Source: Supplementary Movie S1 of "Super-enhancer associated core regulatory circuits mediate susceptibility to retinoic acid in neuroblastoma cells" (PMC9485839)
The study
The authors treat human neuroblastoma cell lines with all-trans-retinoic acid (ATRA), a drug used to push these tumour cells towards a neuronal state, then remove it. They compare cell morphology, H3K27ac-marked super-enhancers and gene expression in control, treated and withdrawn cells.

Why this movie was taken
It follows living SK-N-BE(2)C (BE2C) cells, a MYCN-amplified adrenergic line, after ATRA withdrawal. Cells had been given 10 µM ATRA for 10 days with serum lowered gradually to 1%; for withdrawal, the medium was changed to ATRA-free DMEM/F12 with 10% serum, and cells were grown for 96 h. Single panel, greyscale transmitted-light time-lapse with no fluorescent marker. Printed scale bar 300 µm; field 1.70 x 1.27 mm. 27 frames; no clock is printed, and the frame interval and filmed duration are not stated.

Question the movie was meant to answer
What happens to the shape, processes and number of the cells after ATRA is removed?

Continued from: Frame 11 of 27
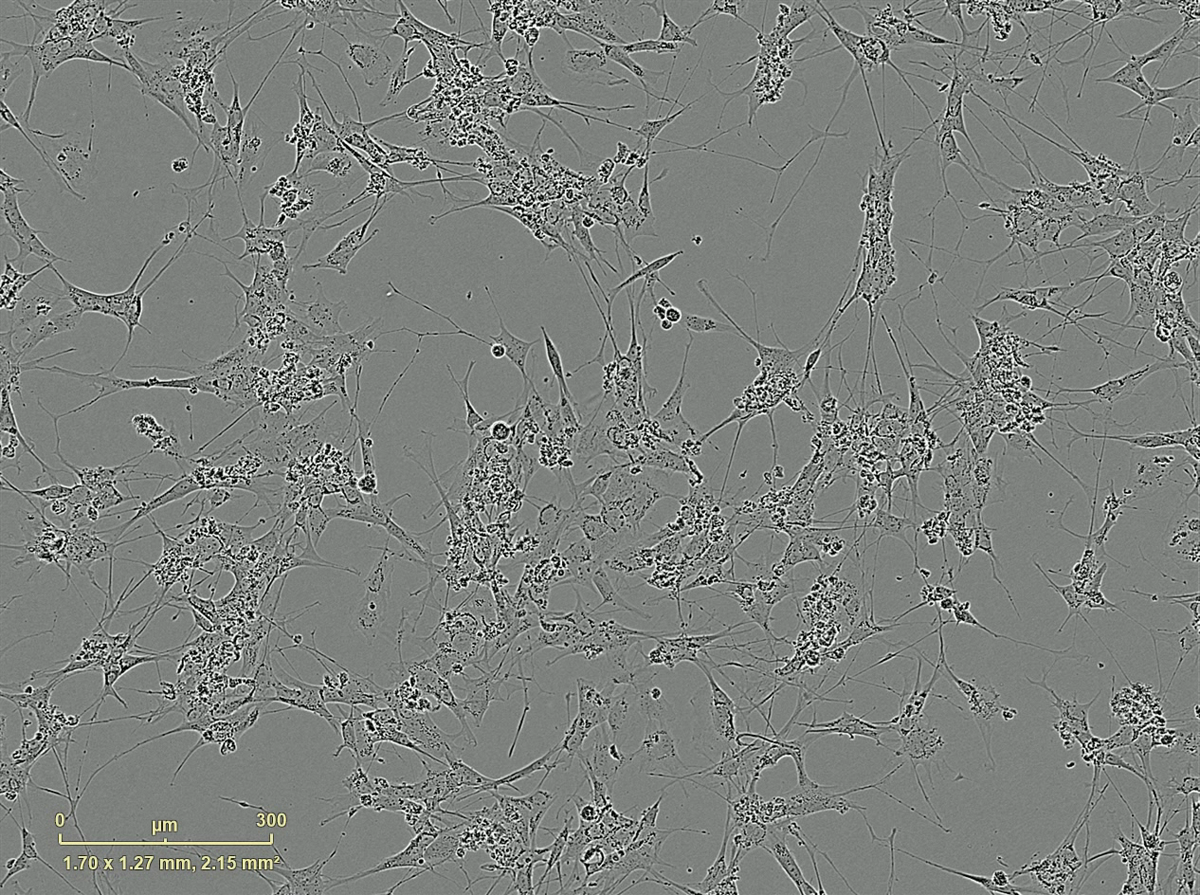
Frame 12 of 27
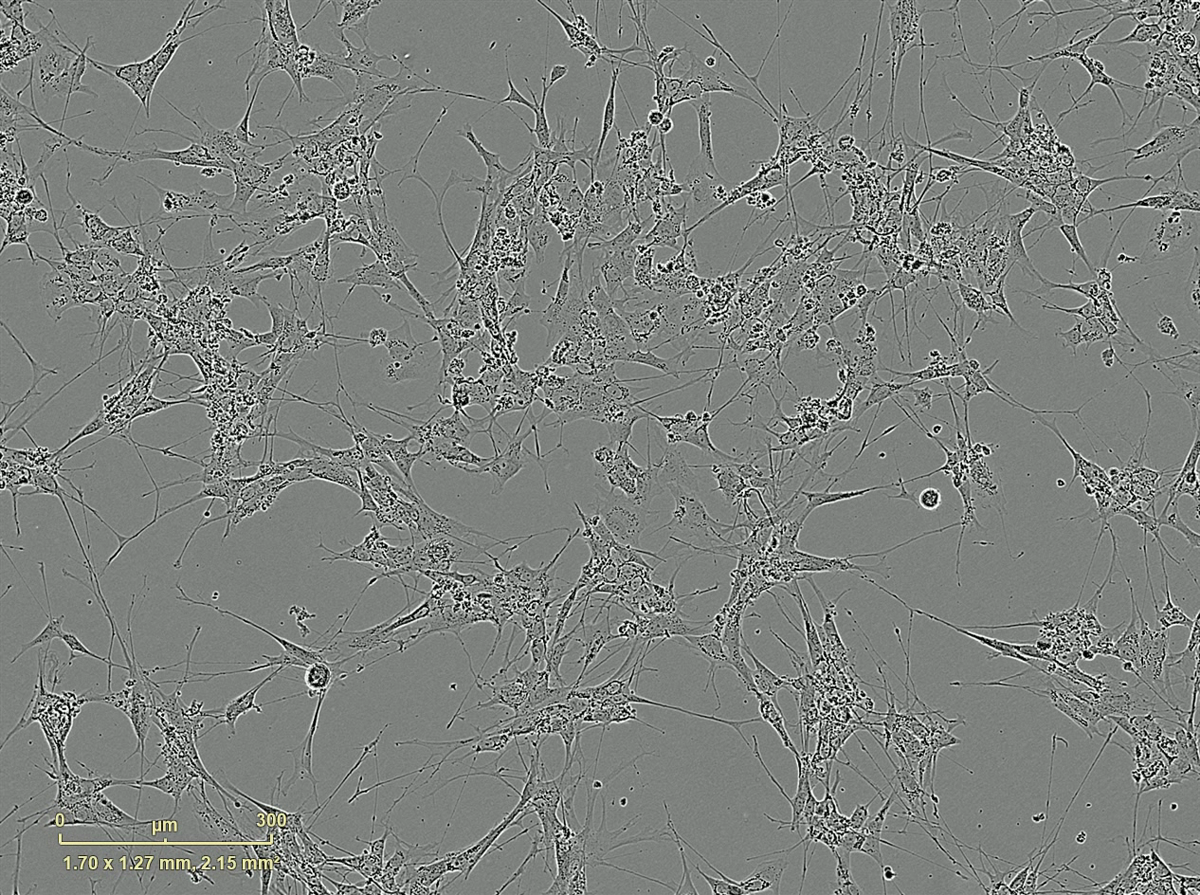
The cells are flattening out of the clumps while keeping their processes, so spreading and neurite-like shape still coexist. The field has moved about 330 µm, so I compare only the shared region. There, the two dense clumps left of the central group carry fewer rounded bodies and show more flat and elongated cells. The central cells form a more continuous low layer, with more nuclei distinguishable. Integrin-based spreading in serum is likely, though loss of loosely attached cells would also expose the layer.

The long branched process above the central group persists, now reaching the group to its left. From the central clump, a thicker, curved process ends in a splayed, forked tip near that branch, consistent with active outgrowth, or a migrating cell's leading process.

On the right, a smooth sphere about 30 µm across lies where a flat patch of cells had been. Rounding for mitosis, detachment or death could produce it. Proliferation therefore remains possible but unproven.

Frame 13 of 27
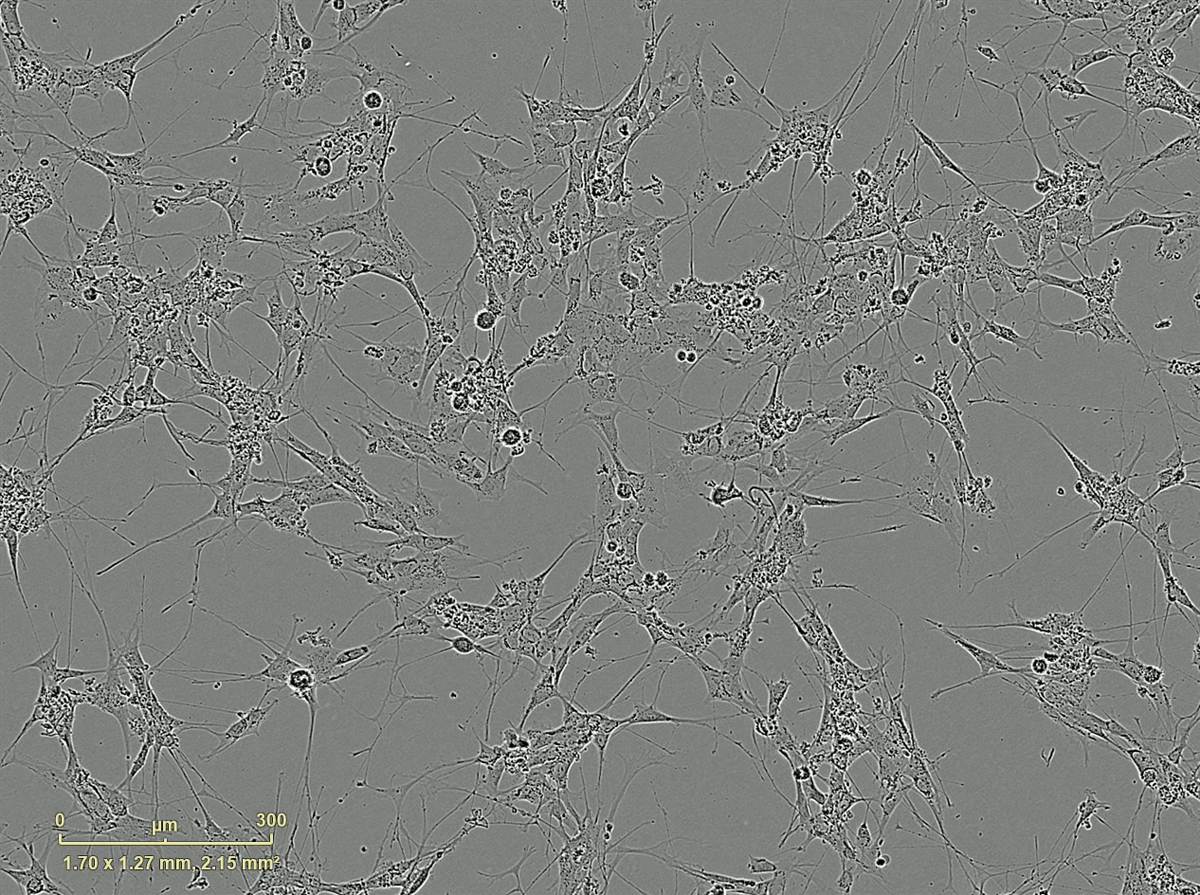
More cells are now rounded, and this is the strongest hint of division so far. Smooth spheres, some about 25-30 µm across, have appeared in the upper-left group and along the centre-left clump, and two touching pairs of smaller spheres lie in and below the central sheet. Size-matched pairs fit newly separated daughters, and cells resuming the cycle in 10% serum without ATRA would produce them. However, neighbours, detached cells or dying cells could also pair by chance. The isolated sphere noted earlier on the right has gone without a clear daughter pair, but a thin, flat patch of cytoplasm now lies where it stood, much like the patch seen there before it rounded. That cell may simply have rounded and respread, so not every rounding can be counted as mitosis. Another large sphere at the lower left persists with several processes radiating around it.

The dense centre-left clump has parted into upper and lower groups joined by a narrow neck, and its link to the central sheet has narrowed as bare substrate opened between them. Below, cells have stretched into parallel spindles. Traction and migration therefore still reshape the layer, while long processes persist.

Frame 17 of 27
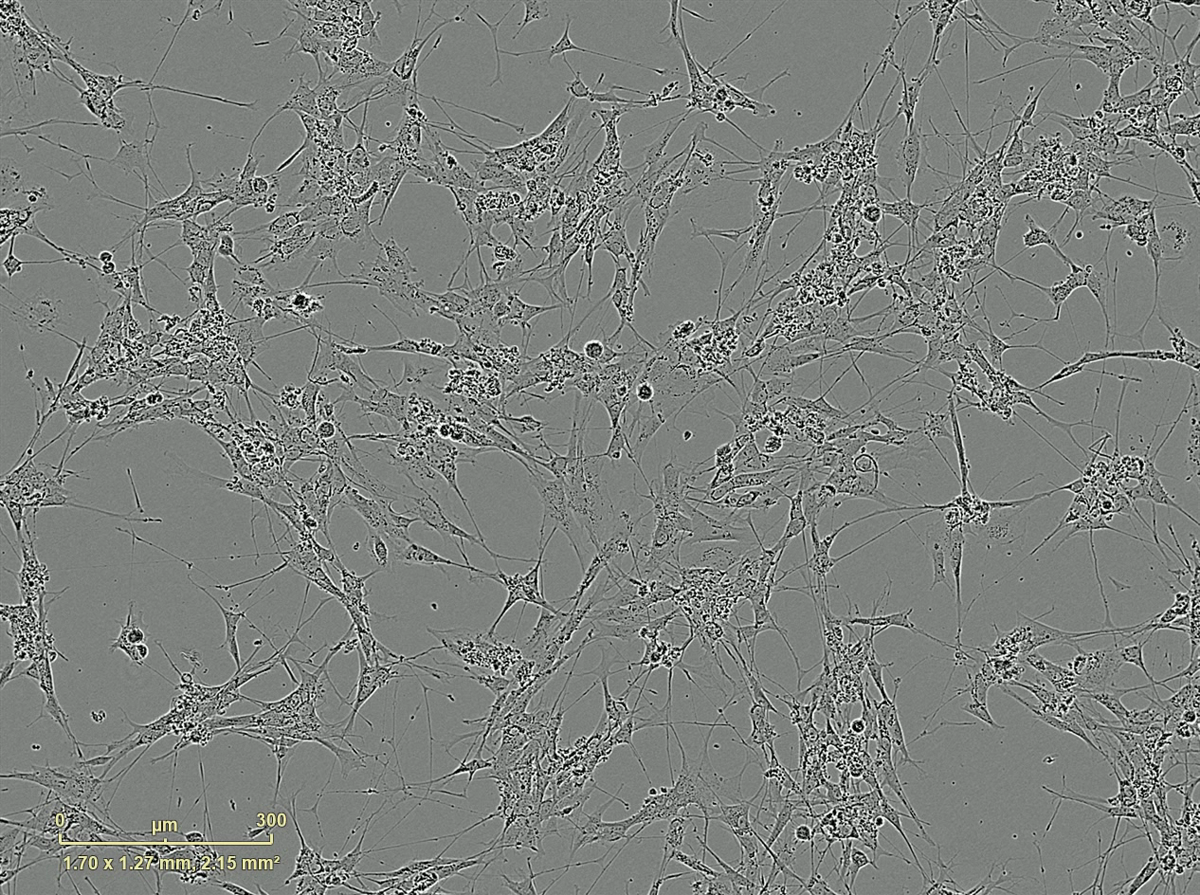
The cells are filling the interior of the network, so the patches to the left and centre now form a more continuous, low layer. The gap that had opened beside the centre-left clump is crossed by flat, roughly parallel spindle cells, and that clump has drawn out into a band reaching the central sheet. Spreading and emigration can explain much of this. Division probably contributes, but overlap still prevents a count.

The large spheres came in a wave: clear ones at least 20 µm across rose from about 6 to 15-18 partway through and then fell to about 8, so rounding is transient rather than accumulating. A touching pair in the upper-left group lasted one frame, with flat cells in that place before and after. Brief rounding followed by respreading fits mitosis, but cells could also have detached; no single cell can be followed through both steps.

On the right, a small cluster has become star-shaped, pulling thick, straight processes up to about 150 µm long. With the smooth, concave margin around the lower-left bare area, this points to continuing tension. Neurite-like processes persist alongside the denser layer.

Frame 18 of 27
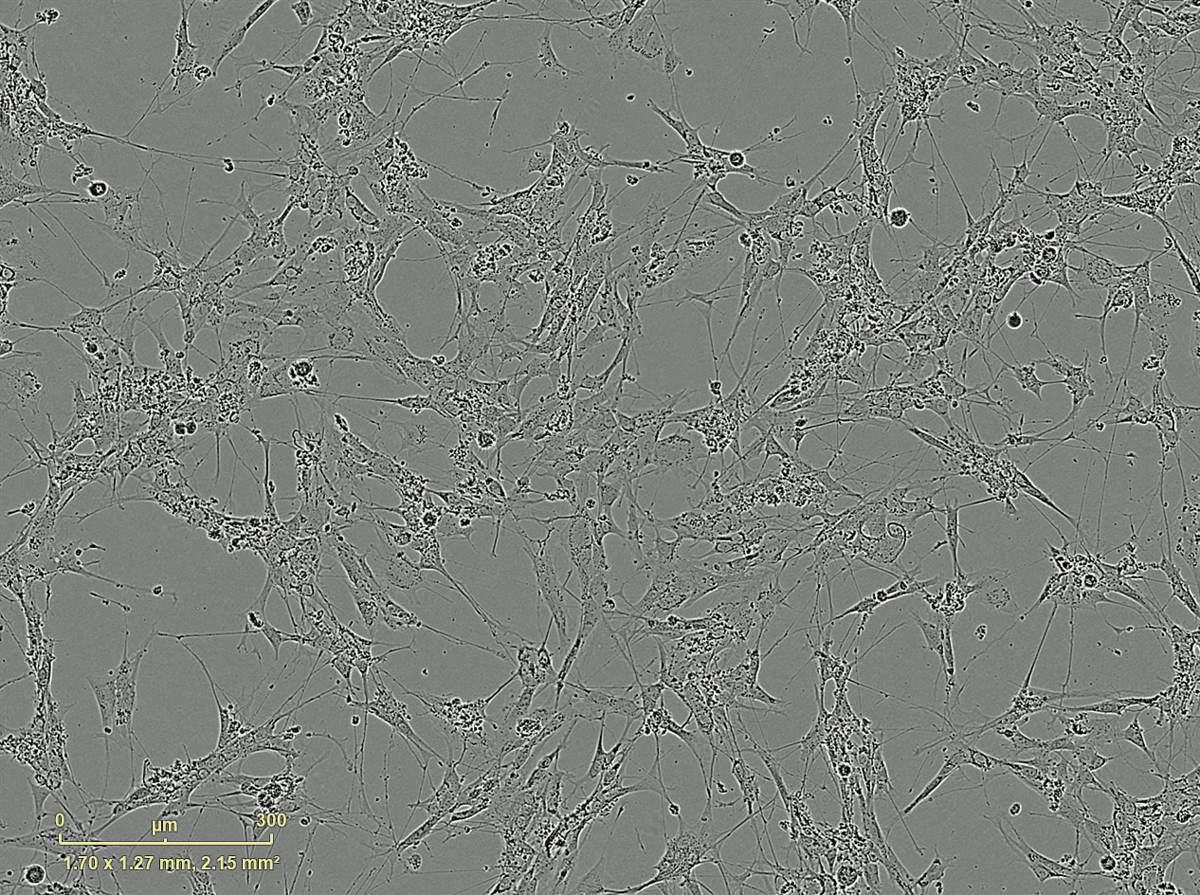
The cells continue to let go of some links while flattening into other gaps. Relative to neighbours (the field has moved about 100 µm), the star-shaped cluster on the right has lost its arm toward the next aggregate. Its upper arm now looks like a separate spindle cell, and the thick cable above has drawn back into a short-armed group, as expected when adhesions fail under actomyosin tension. In the centre, flat cells have partly covered the bare patch above the dense clump, yet bare substrate has opened on its left, so spreading is redistributing cells as well as filling space.

In the lower-left bare area, the small group carrying refractile spheres has been replaced by two flat, side-by-side spindle cells. This is the best candidate yet for rounding followed by daughter respreading, although detachment plus migration could give the same result. The two large central spheres are gone without clear daughters, while new ones lie on the right. Long processes persist.

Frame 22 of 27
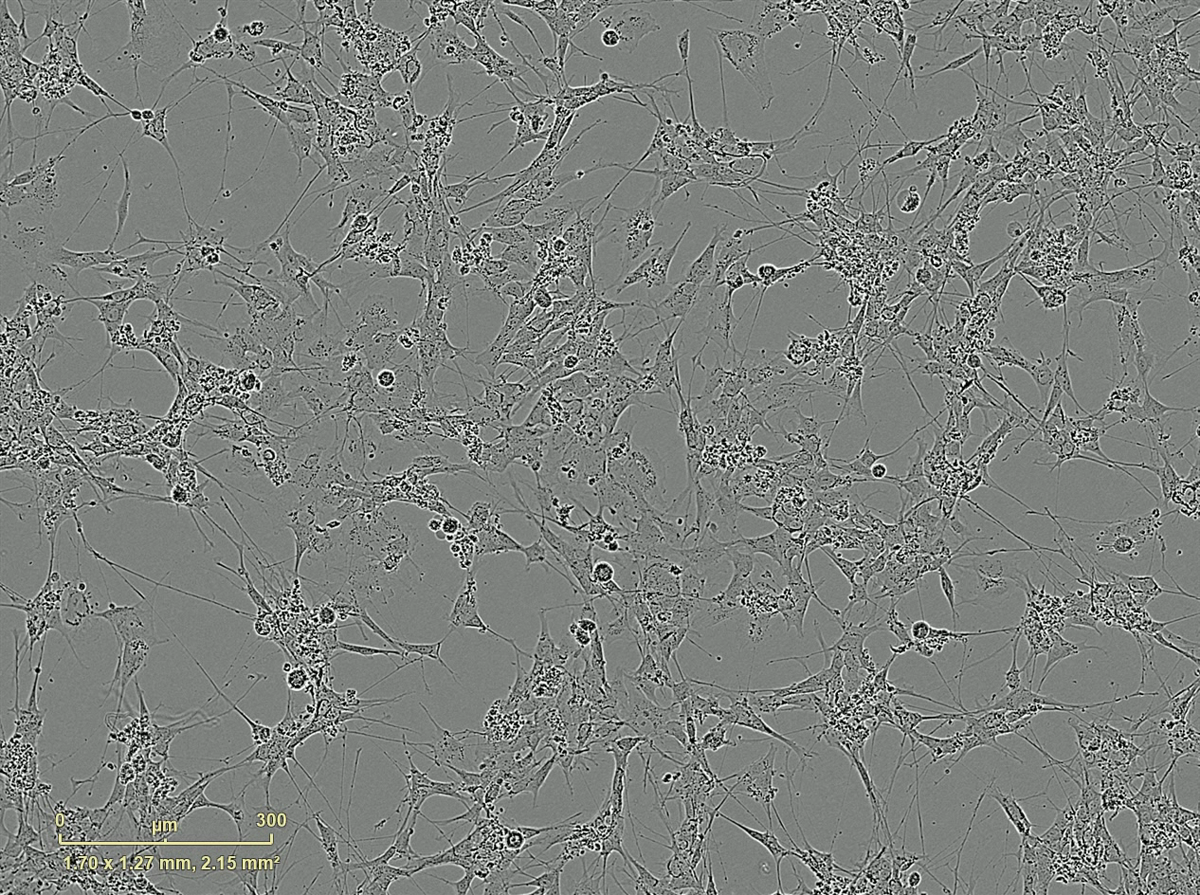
The cells are closing one gap in the layer by flattening into it while another opens next to it. The oval bare patch left of centre, about 110 by 180 µm before, narrowed steadily from its margins, losing more than half of its area, and is now largely covered by very thin, broad cells, with a smaller gap remaining beside the strand along its edge. Flat cells also cover the bare strip below it. On the strand's other flank, however, a new hole has widened. Lamellipodial crawling and integrin-based spreading probably drive closure, tension along the strand may open the other side, and division may supply cells.

Large smooth spheres are scattered across the field and somewhat more common than at the start of this interval (about 12 clear ones, against 9), though no more common than in the earlier wave. This fits more cells entering mitosis in serum without ATRA, but detaching or dying cells remain possible: a sphere at the edge of the left dense clump is recognisable in every frame of the interval while moving about 80 µm, which is unlike brief mitotic rounding if it is one cell.

A star-shaped group now sends radiating processes into the lower-left bare area, so neurite-like shape persists as coverage rises slightly. Net growth looks more likely, but it remains uncounted.

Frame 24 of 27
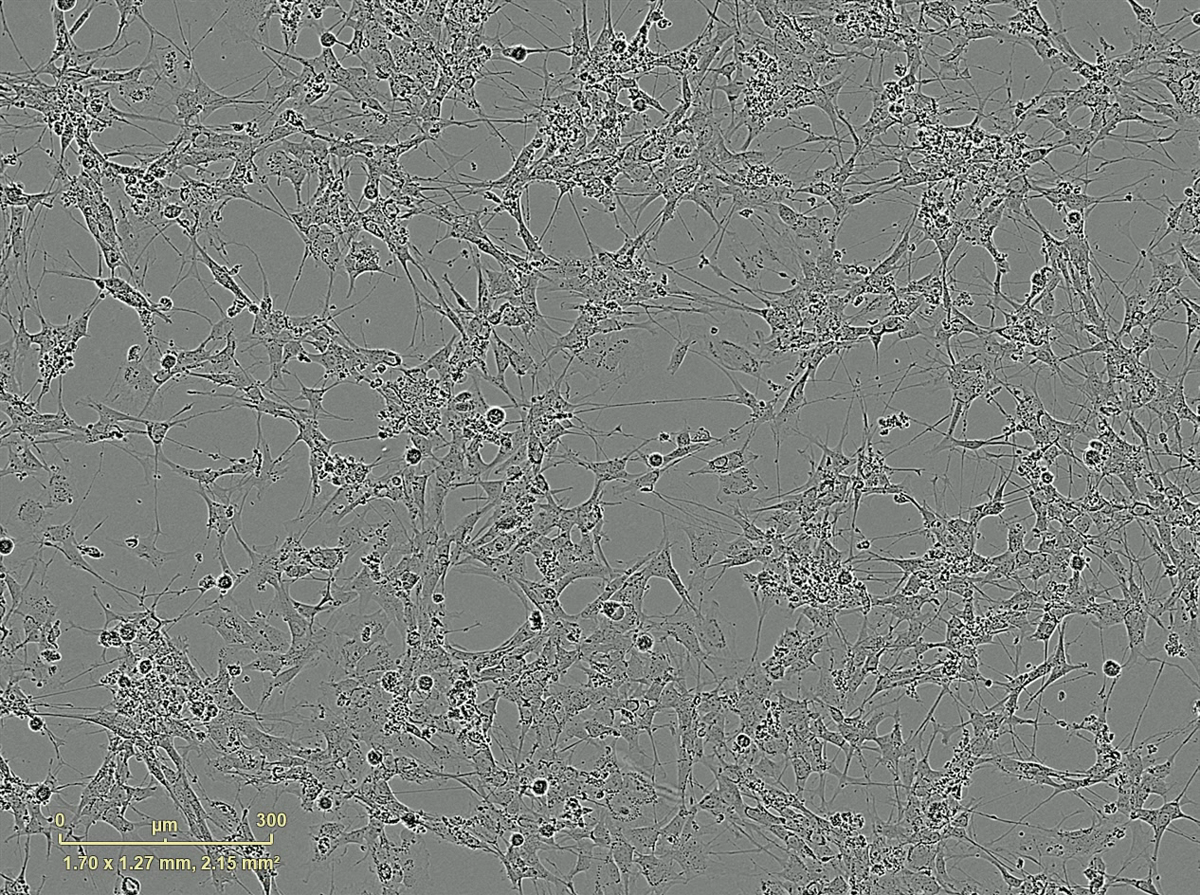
The cells trade gaps from one flank of the central strand to the other. On the left flank, the gap they had nearly closed first reopened, then was covered again by thin, flat cells. On the right flank, a neighbouring hole more than doubled in area and still lies there, about 120-135 µm across. Its smooth, concave margin suggests that actomyosin tension in the bordering cells can outpull lamellipodial spreading on one side of the strand while spreading wins on the other. The layer below the hole remains broad and nearly continuous, and cover of the region seen throughout has risen modestly, from about 80% to 85%, although sharper contrast in the new view may exaggerate this.

Smooth spheres briefly became more numerous around these gaps, and many are no longer recognisable. Some sat at the end of a process, so rounding need not require full neurite withdrawal; in other work, radial glial progenitors keep their basal process through mitosis (PMC8566538). One such sphere below a star-shaped cell apparently persists, leaving delayed mitosis, detachment or death possible.

The field moved about 450 µm, so the newly seen crowded region cannot count as growth. Long processes still persist.

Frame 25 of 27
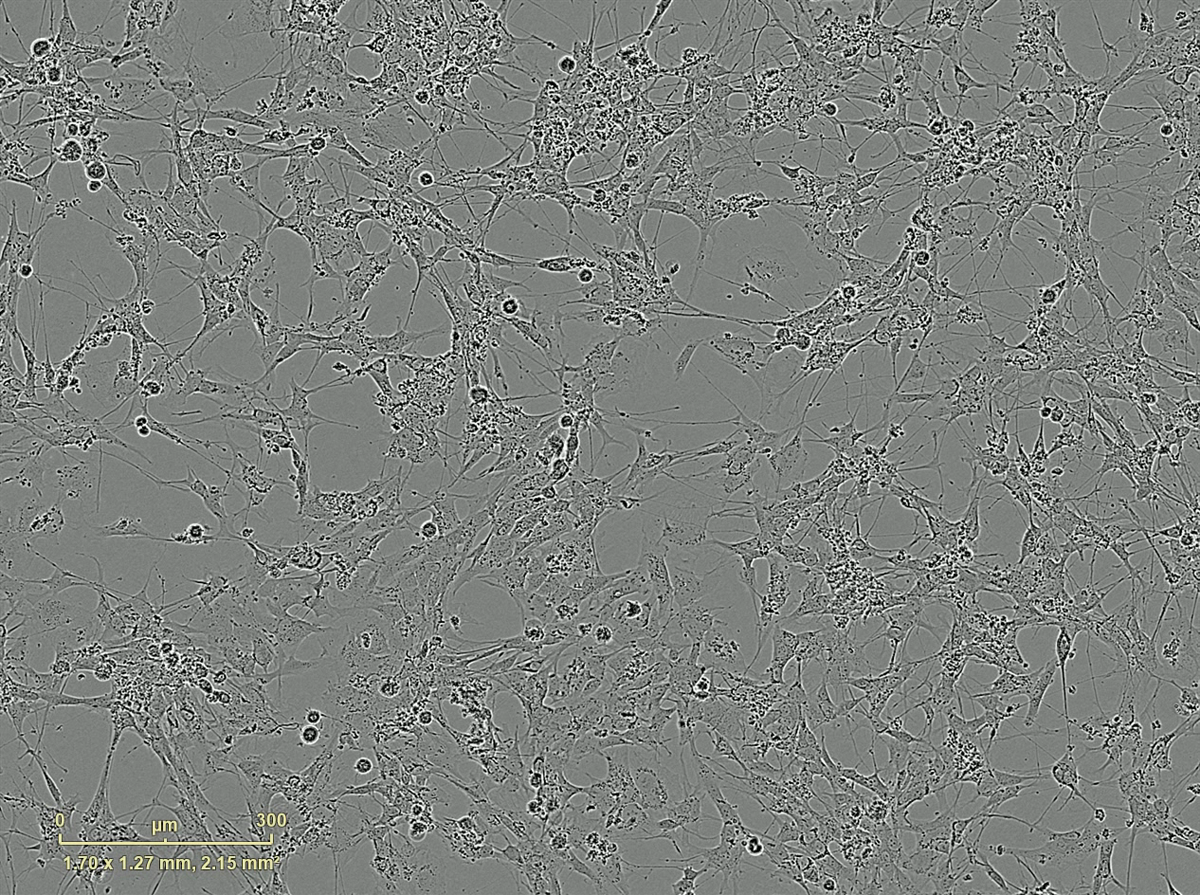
The cells are still trading cover between neighbouring patches, so the layer rearranges with cover steady at about 86%. Beside the dense centre-left clump, a small gap has widened to about 120 by 160 µm as the cells below it gathered into a lower group, consistent with contractile pulling. Meanwhile the large hole on the right flank of the central strand has shrunk by about a third, with flat, elongated cells lying around and partly across it, so crawling closure is now winning where tension had opened the layer. On the left, two thick strands of elongated cells have regrouped into star-shaped clusters linked by fine processes.

Rounding continues, and most spheres are not in their earlier positions. Touching pairs of similar size now lie on a process at the left, in the lower-left sheet and on the right. Pairs fit recent cytokinesis in cells cycling again, but no parent is traceable here, and several spheres simply vanished. Detachment or death therefore remains possible. Long processes persist, so any division is occurring in a culture that still looks neurite-rich.

